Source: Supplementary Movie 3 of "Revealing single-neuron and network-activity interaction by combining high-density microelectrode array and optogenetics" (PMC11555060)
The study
The authors culture dissociated embryonic rat cortical neurons expressing ChR2-GFP (by AAV) on a high-density electrode chip (17.5 µm pitch, up to 1,024 electrodes recorded at once). They stimulate selected neurons with small patterns of blue light and study how single neurons and the whole network interact.

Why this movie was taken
It is part of the experiments on stimulating individual sites in mature cultures (over 30 days). One neuron was stimulated every 5 s. Electrical recordings are apparently overlaid on a still fluorescence image of the same culture, fixed and stained after recording, so the cells themselves do not move. Colours, by the matching figure: MAP2 grey, GABA red, GFP (ChR2-expressing neurons) green, DAPI blue. The red circle probably marks the stimulated neuron; small squares are probably electrode signals, but no key is given. The printed clock runs from 0.05 to 15.00 s. No scale bar; the field is probably the whole 3.85 × 2.10 mm sensing area.

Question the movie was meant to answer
What electrical activity, if any, is recorded across the culture when one neuron is repeatedly stimulated, and where and when?

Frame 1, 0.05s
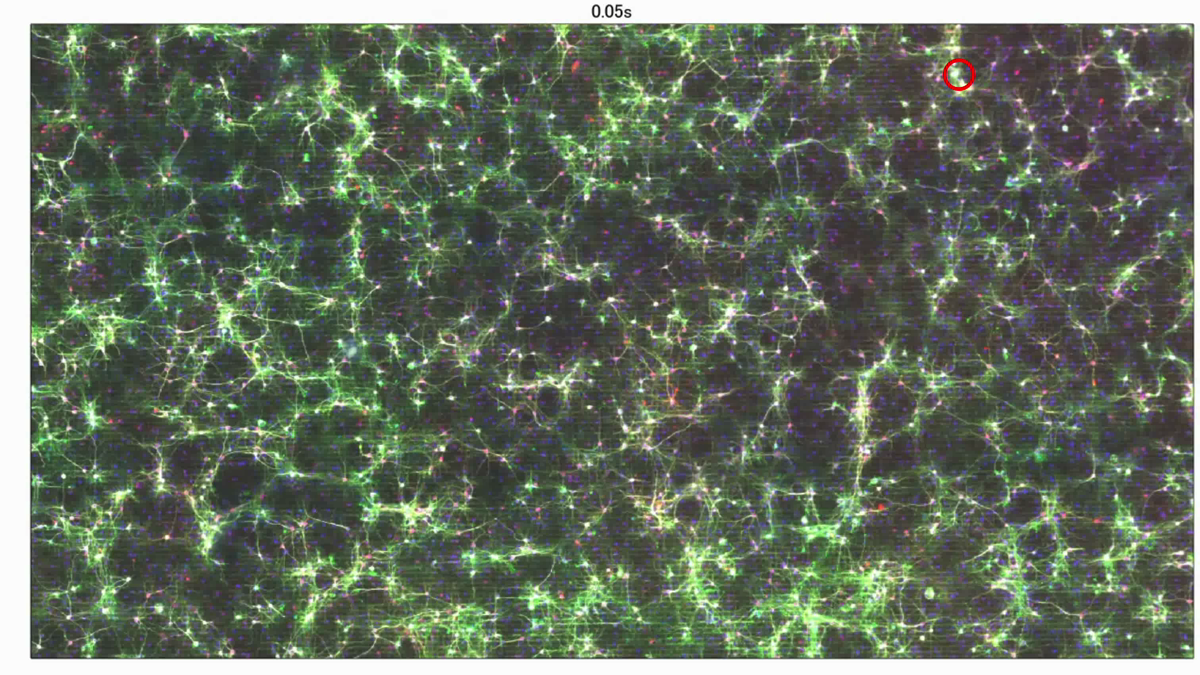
This is a mature network of rat cortical neurons that have rewired themselves on the electrode chip. MAP2-positive cell bodies and dendrites gather in clusters joined by bundled processes, with sparser gaps between. GABA-positive neurons, the inhibitory minority, are scattered among the others, which are probably mostly glutamatergic. Many DAPI-stained nuclei lie in the gaps without obvious MAP2 and are probably glia.

ChR2-GFP fills much of the network, so many neurons could respond to light, and selectivity depends on confining the light to one cell. In such a cell, blue light opens ChR2, cations enter, and the membrane depolarises until sodium channels fire a spike. The spike runs down the axon within milliseconds and releases transmitter onto its partners. In cultures like this, recurrent excitation can amplify a few spikes into a network-wide burst, which inhibition, synaptic depression and adaptation restrain and end. The experiment asks how far one neuron's spikes spread.

The circled target, presumably the stimulated neuron, sits in a GFP- and MAP2-rich cluster near the culture's upper edge. At 0.05 s no electrode marker is visible there or elsewhere, so the network appears quiet. The anatomy is a post-recording still, so only overlaid signals can report activity.

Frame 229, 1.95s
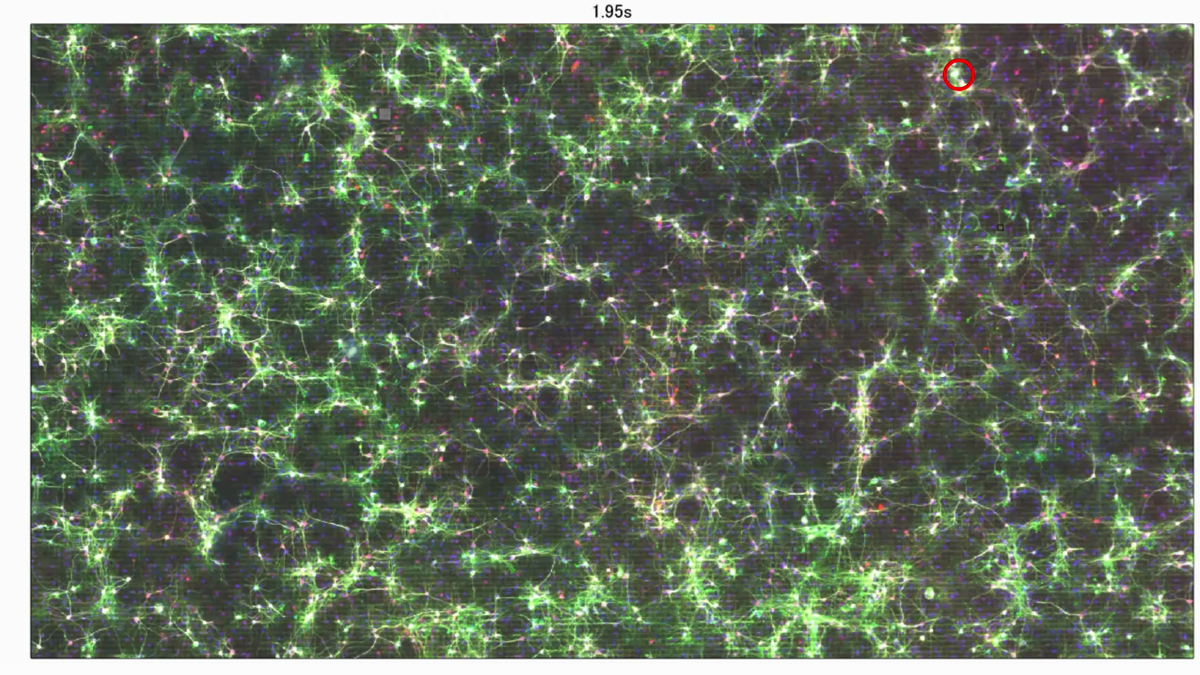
The network is firing sparsely, but often in small groups rather than one neuron at a time. About one new site per 50 ms is marked on average. At 0.40 s, however, seven sites spanning about 0.8 mm of the upper-central network are active together, three lower sites within about 0.5 mm fire at 0.90 s, and at 1.90 s four sites in the upper-left neuron cluster fire, now dimming at 1.95 s. Shared excitatory input or one neuron driving its partners could produce such groups. None recruits a wave, so recurrent excitation stays below the level needed for a burst, perhaps held there by inhibition.

The timing is unexpectedly regular: 42 of 45 new firings fall in steps compatible with a 125 ms rhythm, where about 27 would by chance. Independent spontaneous neurons would not do this, so a timed drive, such as light reaching several places in turn, is possible.

Each patch is a preset block of two to four electrodes, so its size need not be one neuron's footprint. Neither the circled target nor the electrodes touching it are marked, so nothing here is tied to it.

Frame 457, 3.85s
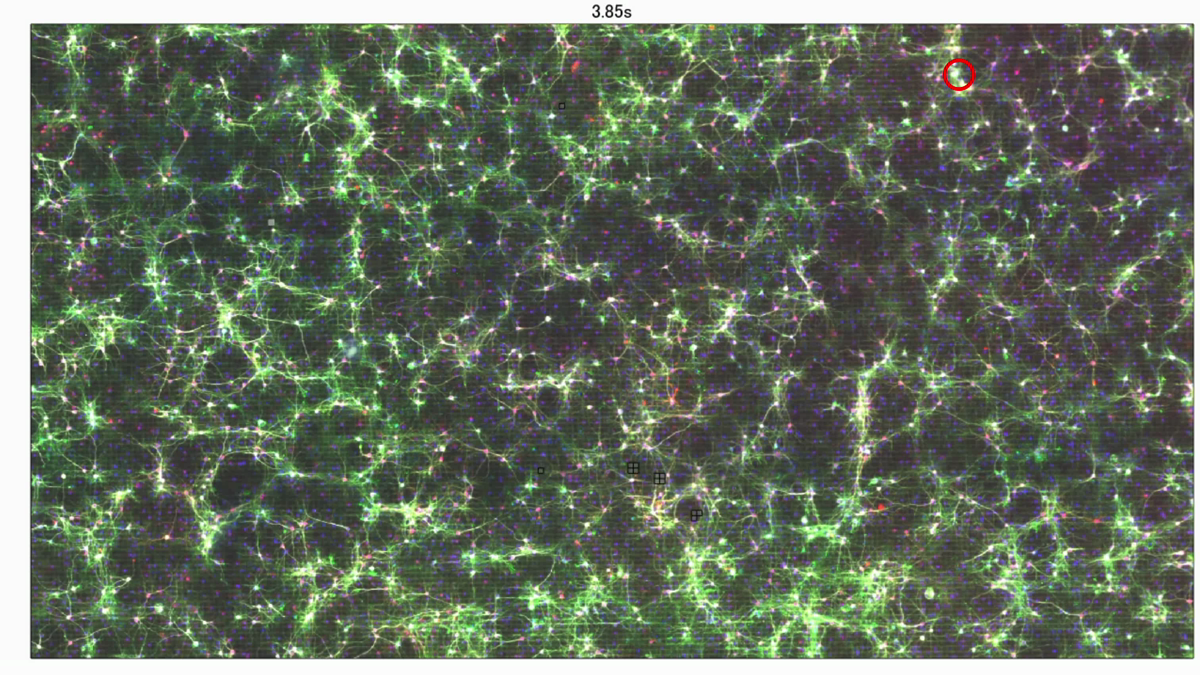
The network now fires in brief local groups that die out, each in a different neighbourhood. The largest comes at 2.75 s, when six central sites within about half a millimetre fire together with a few distant ones. Six sites down the side farthest from the target follow at 3.15 s. Activity then passes through the lower-central MAP2-rich cluster: two sites at 3.50 s, three just above at 3.65 s and three more at 3.75 s, whose markers have faded to outlines by 3.85 s. Markers fade from filled through dim to outline over about 100 ms, so outlines show firing that has just ended.

One lower-central site fires at 3.50 s, fades completely and fires again at 3.75 s, which suggests a real neuron rather than noise. Neurons in each group probably share input or local excitatory synapses, though one axon could be detected at several sites. The 50 ms steps cannot order spikes or synaptic delays.

The 125 ms rhythm largely persists, so some of this firing may be externally timed. No group grows into a burst, and the target region, over a millimetre from the lower-central cluster, stays unmarked.

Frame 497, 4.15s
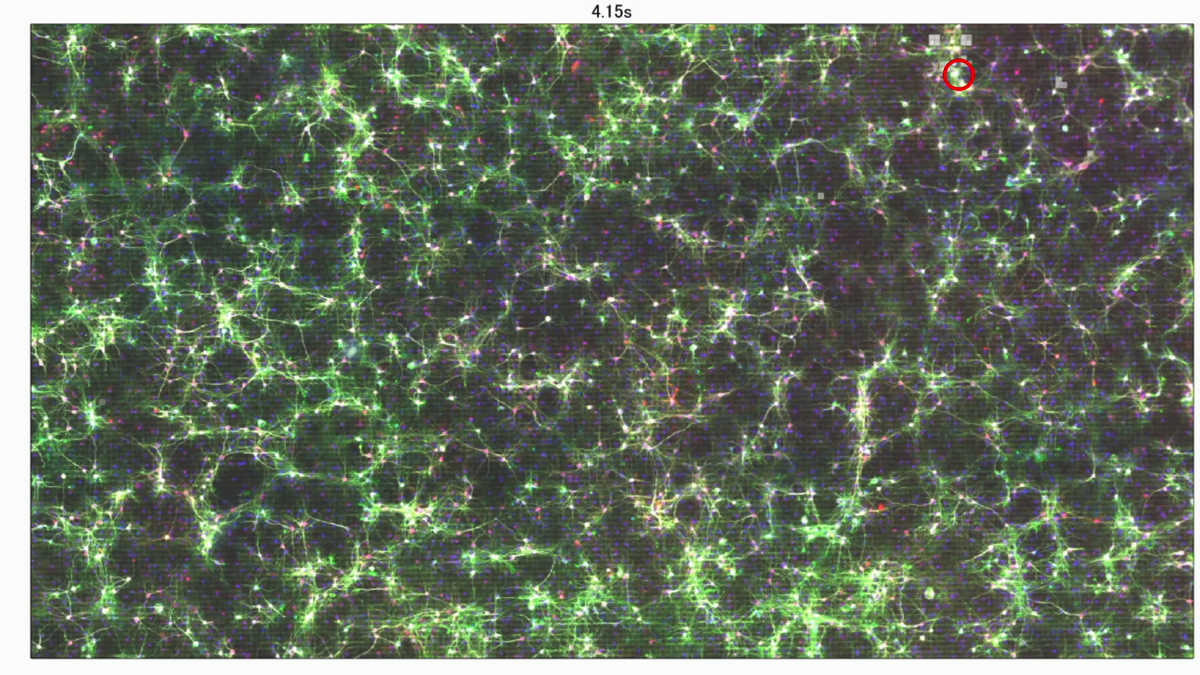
The network's first activity at the target appears, one step before its neighbours join. At 4.10 s electrodes on the circle's rim, about 45 µm from its centre, become marked; only one other site, 3 mm away, fires in that step. By 4.15 s the rim site is still firing and seven more are filled: three within about 140 µm of the target's centre and four roughly 300–600 µm away.

This is the order expected if light opens ChR2 in the target and its spikes excite synaptic partners. Cortical axons recorded on such arrays conduct at about 0.46 m/s (PMC10444024), so spikes need only 1–2 ms to cross 600 µm. A whole step's lead therefore leaves time for synaptic integration, although step boundaries could exaggerate it. In the authors' Supplementary Movie 2, potentials likewise appear in or beside the stimulation circle within about 2 ms of the stimulus. The light is not shown, however, and a light artefact at the rim or a neighbouring cell's spike cannot be excluded.

Recurrence at the same site 5 s later would favour stimulation. Elsewhere the lower-central outlines have gone by 3.90 s, and only one or two isolated sites fire.

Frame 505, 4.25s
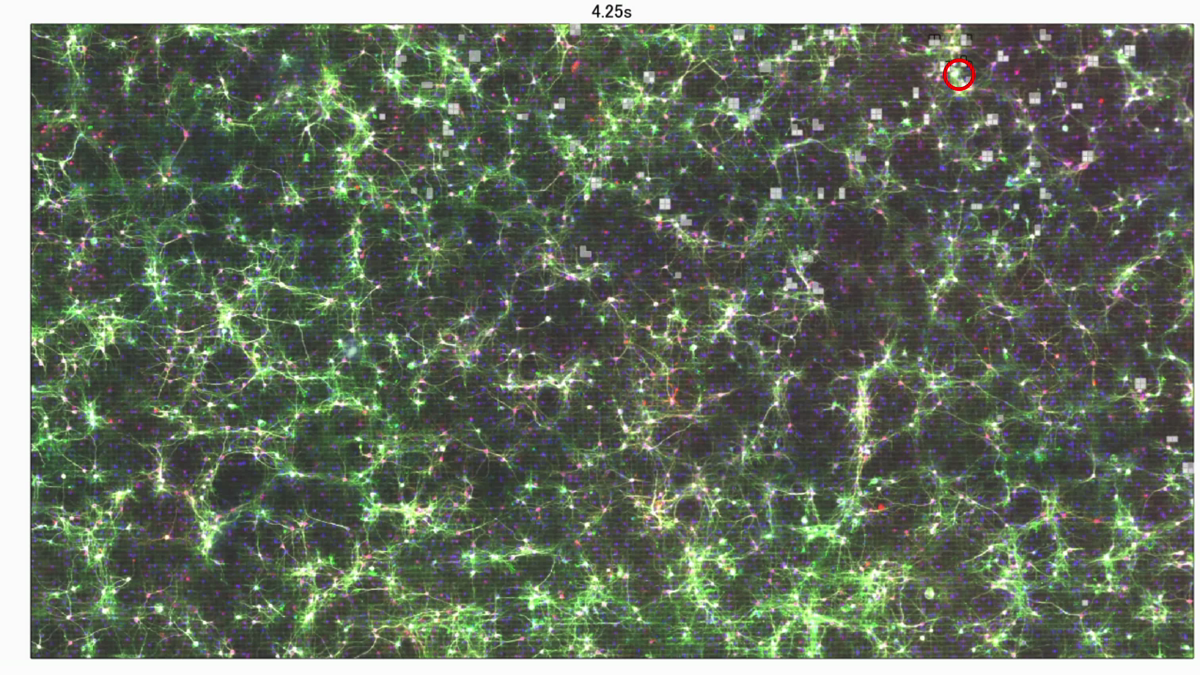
The network tips from a local response into a burst. At 4.20 s excitation holds at seven sites around the target without recruiting any others. Then by 4.25 s about 60 new sites join, mostly in the target's quarter of the culture and up to 1.9 mm away, while most of the lower half stays silent. The tipping comes about 150 ms after the rim site was first marked. This hold-then-jump suggests that the evoked spikes left many neurons depolarised but below threshold, until recurrent glutamatergic excitation outpaced inhibition and fired them nearly together. It is not a front advancing at one steady speed.

The site on the circle's rim is marked afresh in every step from 4.10 s, so the target or an adjacent neuron probably keeps firing as the burst builds. A second site inside the circle, about 30 µm from its centre, joins only at 4.25 s, with the recruited crowd. The electrodes above the target are partly outlined and partly refilled, so some first responders are also firing again.

The rim's early, sustained firing supports ignition by the target, although the stimulus itself is not displayed.

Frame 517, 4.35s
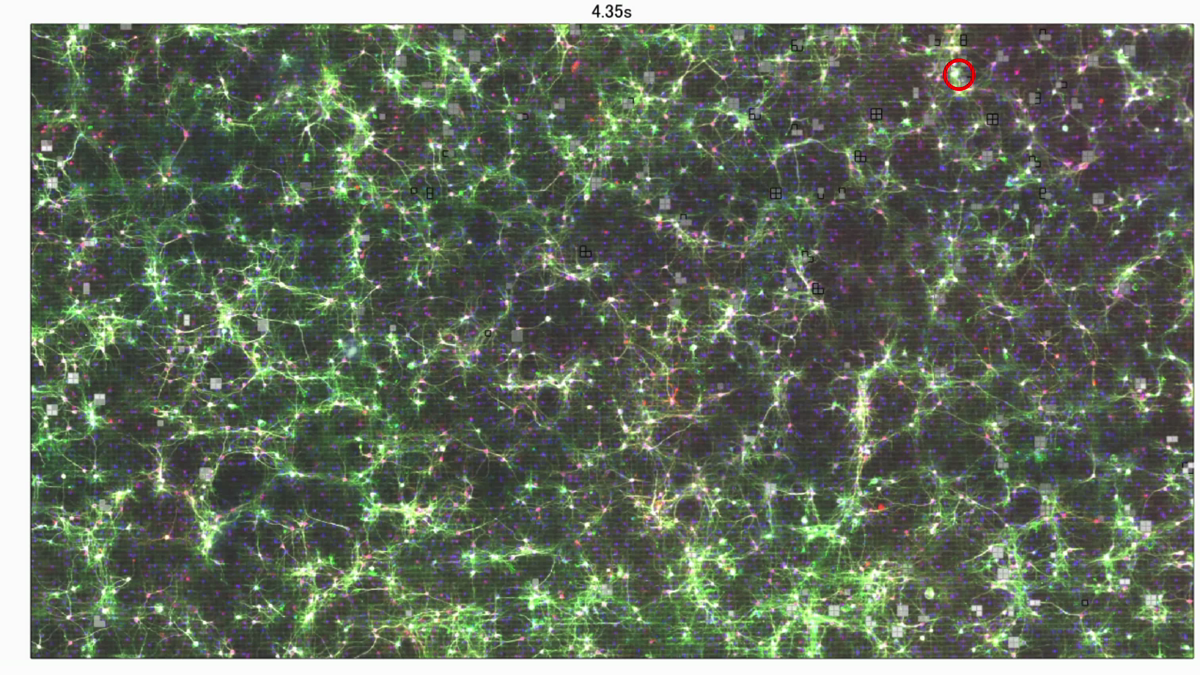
The burst has become a wave that sweeps the culture and falls silent behind its front. At 4.30 s about 100 sites are active, nearly half newly recruited. They include sites down the target's side to the lower edge and a few near the far upper corner, 3 mm away. By 4.35 s about 50 sites fire, mostly along the opposite edge and the lower edge, and none in the upper quarter around the target. From the 4.20 s hold, the leading sites covered 3 mm in about 100 ms, roughly 30 mm/s. Axons alone would be about fifteen times faster at 0.46 m/s (PMC10444024), so the wave is probably relayed synapse by synapse.

Lower sites silent at 4.25 s had therefore mostly not yet been reached. Transmitter depletion, potassium-driven after-hyperpolarisation and recruited GABAergic inhibition could all quiet the upper network and stop the wave turning straight back, but the markers cannot separate them.

The site on the circle's rim last fires at 4.30 s and is dimming by 4.35 s. It therefore fired before its neighbours and through the build-up, then stopped with them.

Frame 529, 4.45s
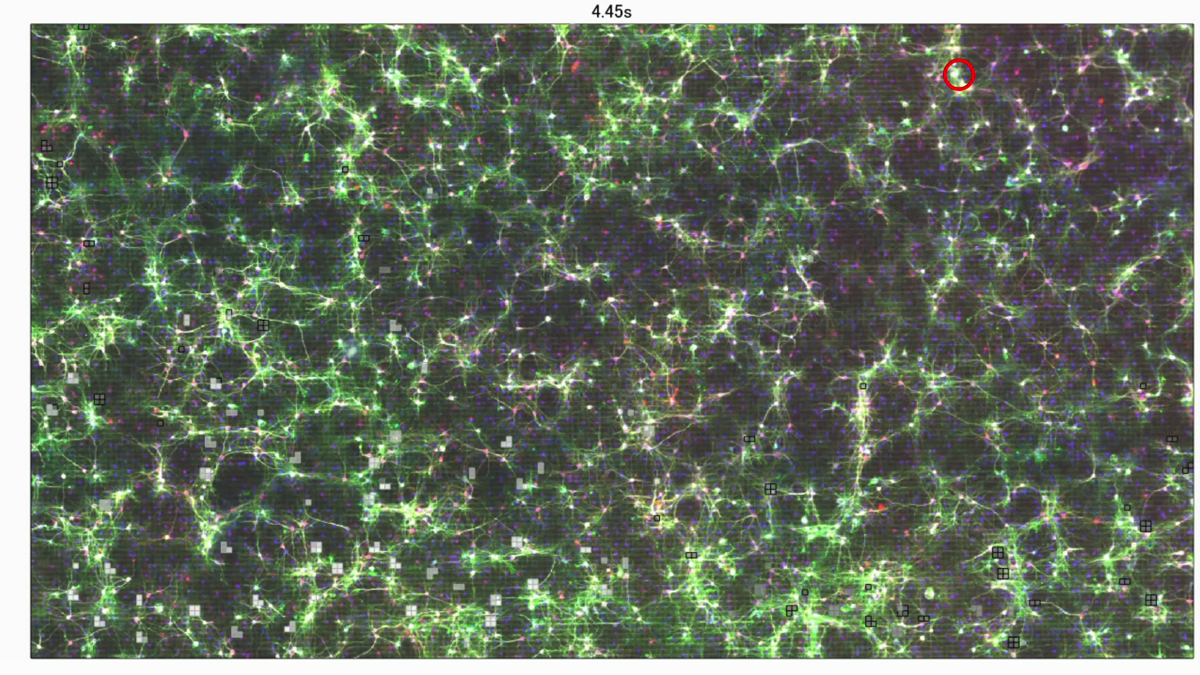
The burst has moved to the part of the culture farthest from the target, where it is gaining strength again. Active sites fall from about 100 at 4.30 s to 36 at 4.40 s, mostly along the lower edge, then rise to 55 at 4.45 s. Around 40 of these crowd the opposite lower quadrant, about 2–3.4 mm from the target, and more than half are newly recruited. Some are nearer the target than the far edge that fired at 4.35 s, so the wave did not spread as a simple circle. It probably took the best-connected routes first and entered this quadrant late, through more synapses.

Behind the front, the upper outlines of 4.40 s have gone and few sites there relight, as expected if neurons are held down by depressed synapses, after-hyperpolarisation or inhibition. Each patch fades over about 100 ms, so only firing before about 4.35 s is being lost from view there.

The sites touching the circle show only outlines at 4.40 s and nothing afterwards. The target's neighbourhood therefore stopped after 4.30 s while the distant network carried on without it.

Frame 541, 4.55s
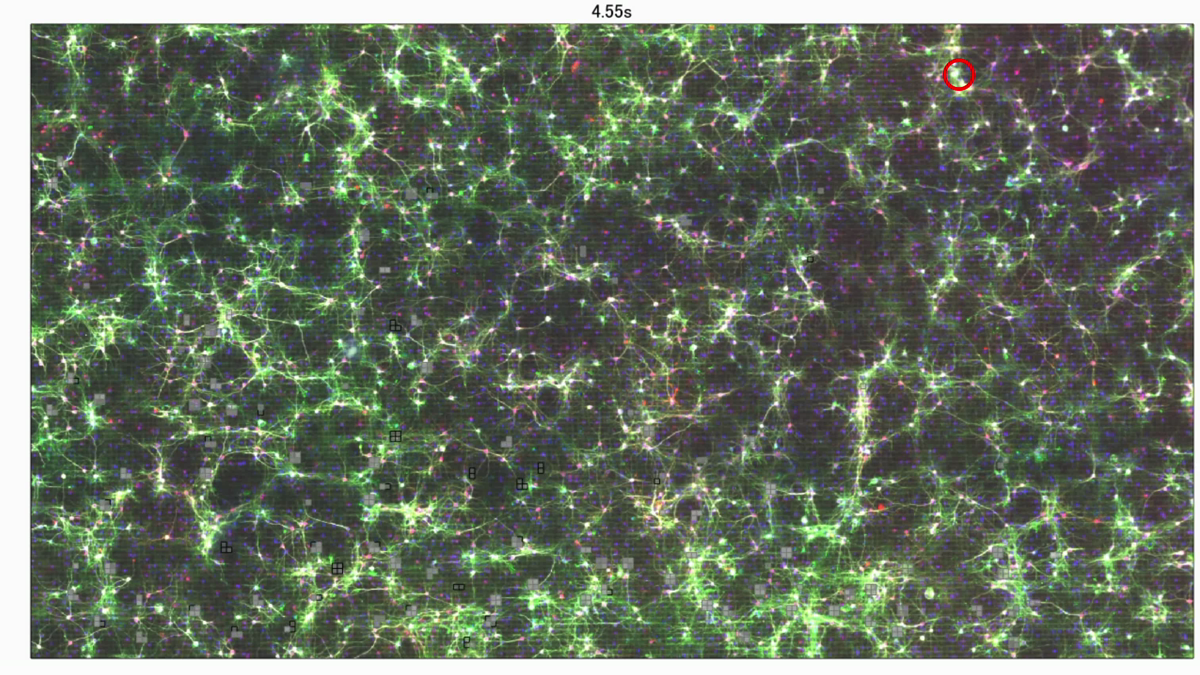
The burst surges a second time, almost entirely away from the target, and then stops everywhere within one step. At 4.50 s about 97 sites fire, nearly as many as at the 4.30 s peak, mostly in the lower half. Only three lie in the target's upper quadrant. At least 36 of them had fired earlier in the burst, faded and now fire again, so these neurons were not fully refractory. Recurrent loops probably re-excited regions the first wave had crossed, using synapses that still had transmitter to release.

By 4.55 s only three sites may still be firing and the rest are dimming, so spiking collapsed within about 50 ms. Such a shared stop suggests that recurrent excitation became too weak to sustain itself, through transmitter depletion, after-hyperpolarisation or inhibition; the markers cannot tell which.

About 200 recording sites have taken part in this one burst. The target's own neighbourhood has been silent since 4.30 s, so the second surge was sustained by the distant network rather than by continued firing at the target.

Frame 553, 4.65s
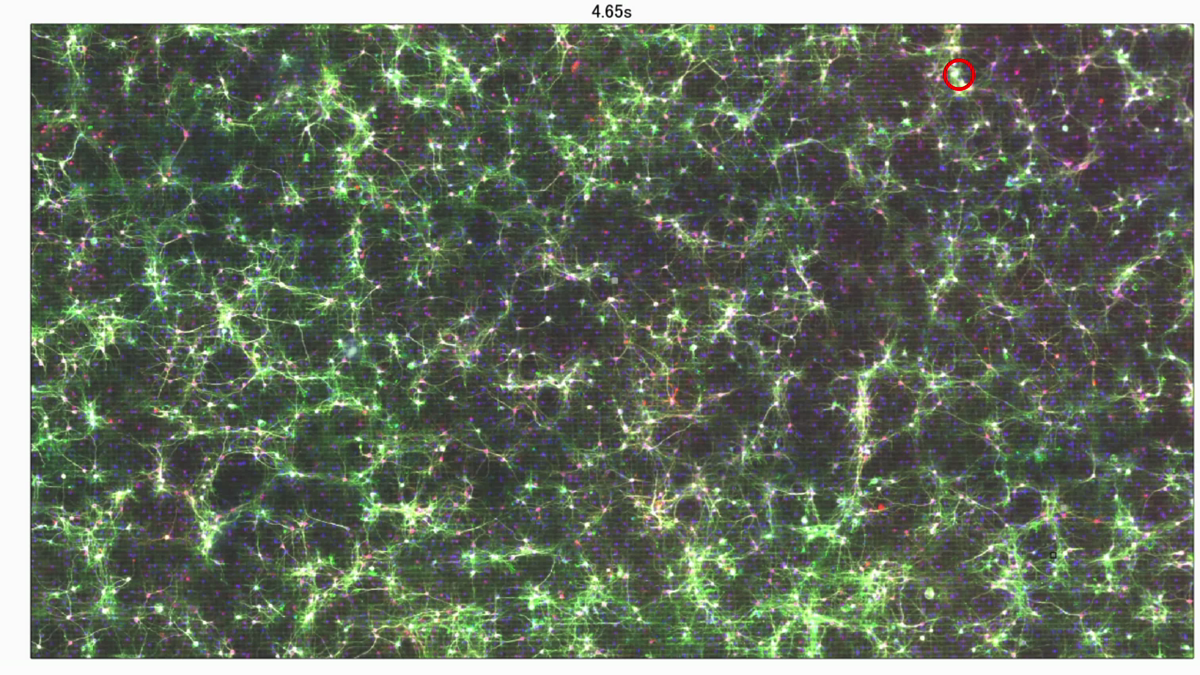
The burst is over. No new site fires at 4.60 s, and the markers dim at 4.55 s turn to outlines in place and are nearly all gone by 4.65 s. Spiking had therefore mostly ended by about 4.50 s, and the burst lasted about 400 ms from the first marker on the target's rim at 4.10 s.

The network returns to the sparse level seen before the burst. Two isolated sites fire at 4.65 s, within the usual range, since about half of the 50 ms steps before the burst had no new firing at all. One is a central site that had fired at 4.50 s and now fires again; neither recruits visible neighbours. Single neurons can thus reach threshold almost at once, whereas excitation no longer spreads from them. Depleted vesicles and lingering after-hyperpolarisation would have this effect, but sparse firing failed to spread before the burst too, so these frames do not prove a refractory state.

The electrodes touching the target are unmarked.

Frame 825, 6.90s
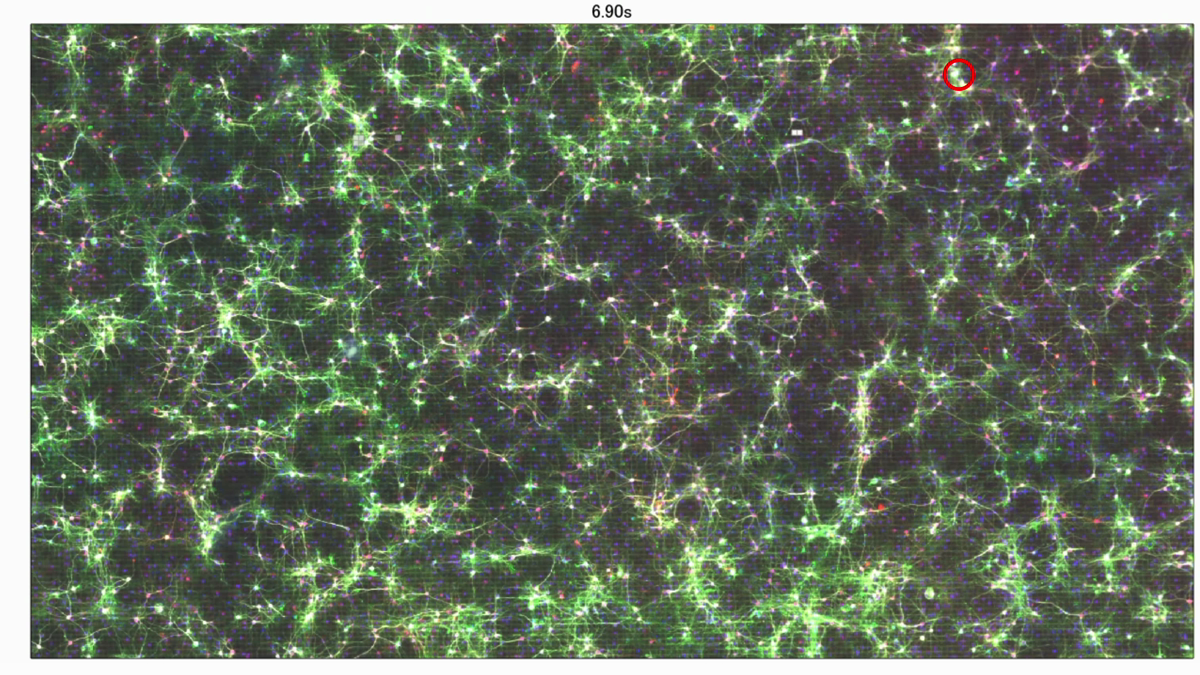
The network is back to local firing, and much of it repeats what happened exactly 5 s before. At 5.40 s seven sites fire together, six of them the same as at 0.40 s, and lower groups active at 1.15 s return at 6.15 s. Between 5.05 and 6.90 s, 22 of 50 new firings occur at a site that fired 5.00 s earlier, against at most two for other delays. Spontaneous activity would not keep such time. These groups are therefore probably driven on the 5 s stimulation cycle, perhaps by light given to other sites in turn. None starts a wave.

At 5.00 s, about half a second after the burst, an upper-central MAP2-rich cluster is already active, so these neurons had recovered enough excitability to spike.

One activity stands apart. From 6.30 s two sites about 280 µm apart, both roughly 550 µm from the target, fire in most steps through 6.90 s. A tonically active neuron recorded at two points along its axon, or a coupled pair, would explain this. Its many spikes do not ignite the network.

The electrodes touching the target have been silent since the burst.

